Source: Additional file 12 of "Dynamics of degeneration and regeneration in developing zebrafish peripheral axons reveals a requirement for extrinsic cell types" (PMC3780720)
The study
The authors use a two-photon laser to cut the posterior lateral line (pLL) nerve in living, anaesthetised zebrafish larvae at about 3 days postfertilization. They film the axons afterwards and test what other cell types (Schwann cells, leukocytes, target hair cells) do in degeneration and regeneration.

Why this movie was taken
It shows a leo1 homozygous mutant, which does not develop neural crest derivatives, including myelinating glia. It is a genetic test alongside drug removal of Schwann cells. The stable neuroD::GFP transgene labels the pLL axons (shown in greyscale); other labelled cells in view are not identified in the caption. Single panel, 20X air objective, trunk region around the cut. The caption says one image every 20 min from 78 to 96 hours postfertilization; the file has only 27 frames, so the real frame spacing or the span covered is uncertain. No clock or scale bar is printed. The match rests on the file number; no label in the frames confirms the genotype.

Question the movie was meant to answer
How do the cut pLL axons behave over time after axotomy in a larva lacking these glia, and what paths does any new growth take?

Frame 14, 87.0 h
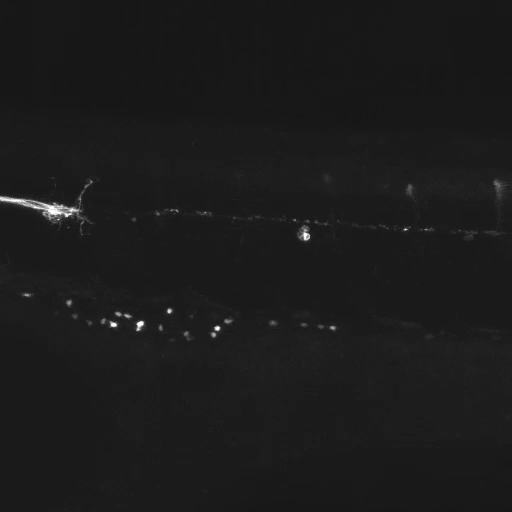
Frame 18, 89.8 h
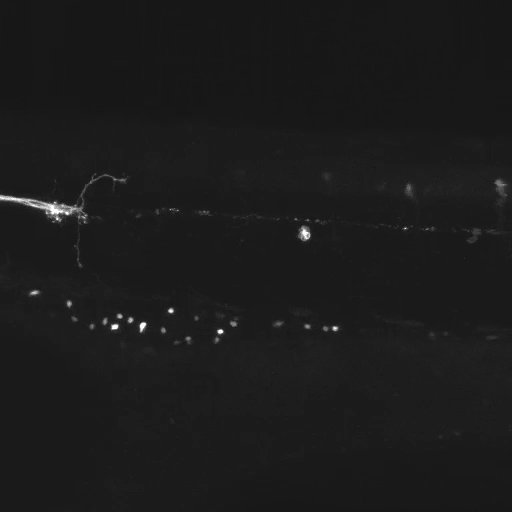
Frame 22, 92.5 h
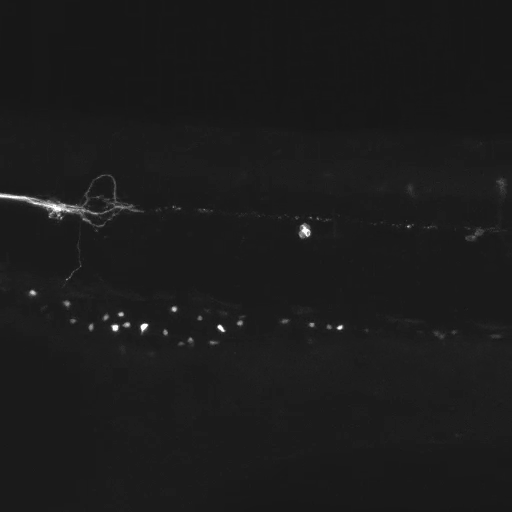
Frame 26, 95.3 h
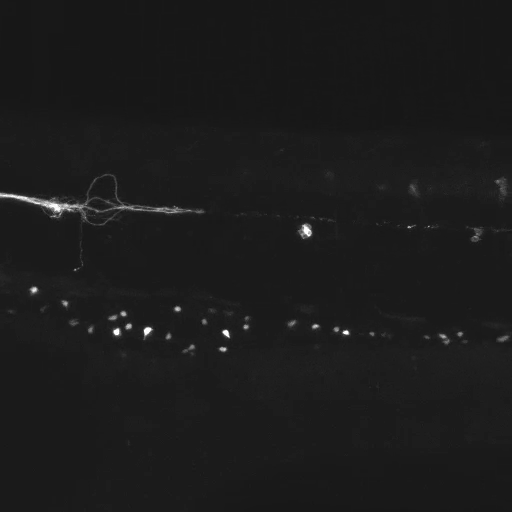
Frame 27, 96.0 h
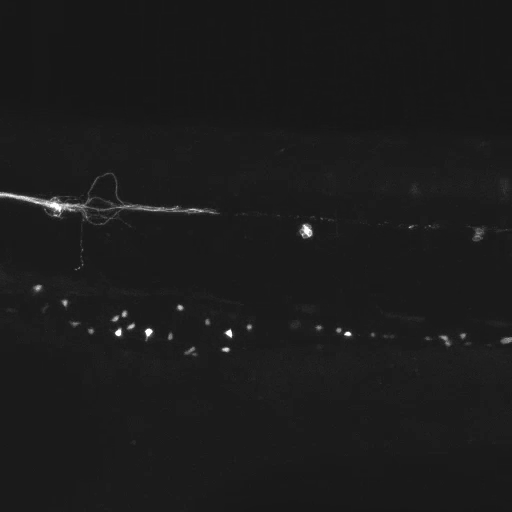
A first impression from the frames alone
Loose, looping growth is confined to the lesion, and the axons bundle where the old distal nerve began. Frames: between the cut end and one convergence point, axons separate into a dorsal arch, middle strands and ventral loops; beyond that point they run straight and close together. By eye, the convergence point matches the most headward debris seen around 82-83.5 h (frames 7-9), so the splayed zone has about the same extent as the cut. Inference: without crest glia (if the genotype is right), a non-glial track survives outside the burn and is missing within it. Basal lamina, interneuromast cells or skin-derived matrix could provide it. Glia might then matter mainly for bridging a lesion rather than for following the path. Axon-axon adhesion alone explains the bundling but not why it starts there.

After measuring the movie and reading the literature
Mislabelled movie: cut-site looping is the copper experiment
In this one larva regrowing nerve fibres splay at the cut and then run on as a tight bundle, but the movie's last frame is the paper's own "Copper" figure panel, so it cannot show what happens without glia, and the fibres rejoin before reaching the old nerve's lasting remains.

The test this idea most needs, labelled glia or matrix across cuts of graded length, cannot be run on these files, and the two tests that could be run went against it.

After a nerve is cut, its axons must cross damaged tissue and then find the old route. The first reader saw axons loop within the cut and bundle beyond it, and inferred that in a larva without crest glia a non-glial track survives outside the burn.

Test one, the lesion edge, failed. The debris used as a marker is a fleck found at different places in different frames; lasting nerve debris starts at x=156-162, with a faint end near 136-139 in early frames. Axons converge at x=120, inside the gap.

Test two, the genotype, failed. Figure 6E, labelled Copper, is this movie's last frame: 15 of 15 landmarks match at 0.67 px, against 5-9 in other movies, and held-out landmarks are predicted to 0.88 px. The growth tip agrees within 1 px and two other axon features within 3-5 px. At least five other files hold contents that do not fit their captions. This is very probably Additional file 8. Glia were not deliberately removed there, so the movie says nothing about growth without them.

What is seen, in one larva: two to five strands in a band 37-52 px wide at x=88-119, collapsing to 11 px at x=120 and staying at 4-9 px to x=212. Branches also leave headward of the cut and one never rejoins, so looseness is not strictly confined. Of four other movies showing the cut, one (S17) clearly repeats a rejoin inside the gap; S8 and S13 do not form a straight distal bundle.

What is untested: the cause. Contact with distal glia, mutual adhesion, or recovery from copper all remain possible. The authors link the return to hair-cell regeneration. Hair-cell signal is present from frame 1, so first appearance is not the trigger here, but it keeps rising until about frames 19-21, as axons rejoin at 20-22. That is compatible with their view, though saturated pixels and brightening gut cells make it weak.

The authors already describe copper-treated axons straying, then rejoining the myoseptum, in 8 of 15 larvae. The nearest independent paper opened, PMC4457030, reports axons left defasciculated over the lesion with glia present. All that remains is the rejoin position. The useful outcome is a warning not to use this file as leo1 evidence.

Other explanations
1. leo1 larva with a surviving non-glial track (original reading; about 4%). For: file number and caption. Against: Figure 6E match; convergence not at the lasting debris edge.
2. Neuromast loss or copper toxicity causes the looping, relieved as hair cells return (the authors' reading; about 40% as a contributor). For: 8 of 15 copper larvae erratic, controls near zero; here neuromast signal rises until about frames 19-21 (area above 100: 38 to 92 px) and axons rejoin at frames 20-22, so the timing is compatible. Against: hair-cell signal is already present in frame 1, so first appearance is not the trigger here; the signal is partly saturated and gut cells brighten too, so its timing is a weak test.
3. Axon-axon adhesion (about 25%). For: the dorsal arch rejoins other strands inside the gap; followers track pioneers in the paper. Against: does not alone explain return to the original line.
4. Artefact in the axon shape (under 3%): small drift, strands persist over about 7 frames or more. Depth differences are invisible in a projection.

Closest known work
PMC3780720 (source, passages read): same animal, same looping and rejoining, under copper; no measure of the rejoin point.
PMC4457030 (opened, passages read; nearest independent paper): laser cuts leave a 20-50 um glial gap, Schwann cells bridge it, and most regenerating axons "often remained defasciculated over the injury site". Same: looseness at the lesion. Differs: glia labelled and present, no copper.
PMC4214607 (opened, passages read): "minor defasciculation of the nerve within the area where electroablation created a gap" in some cases; axons and distal Schwann cells bridge it; without Schwann cells axons wander widely. Differs: electroablation, no copper.
PMC12848573 (opened, passages read): bundled growth along the myoseptum once the lesion is crossed, with late ErbB block delaying the crossing. Differs: concerns neuromast branch points and collagen XVIII.
Left as new: only the rejoin position inside the gap, in 1 larva plus S17.
PMC7957880 and PMC10464982 seen in search only, not opened.

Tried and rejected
Frames 7-9 debris as the lesion edge: rejected. My earlier claim that neuromast signal plateaus by frames 16-18, well before rejoining: withdrawn, it rises to about frames 19-21, saturates, and gut cells brighten as well. Hair-cell growth as strong evidence for copper: downgraded. First hair-cell boxes returned zeros, redone; the second-neuromast count includes nerve signal and was not used. One script stopped at an indexing error after the held-out test, rerun as a check. S8.mov as copper comparison: rejected, no neuromast visible and no straight return. leo1 phenotype search: nothing on leo1. Distances are in pixels; there is no scale bar.

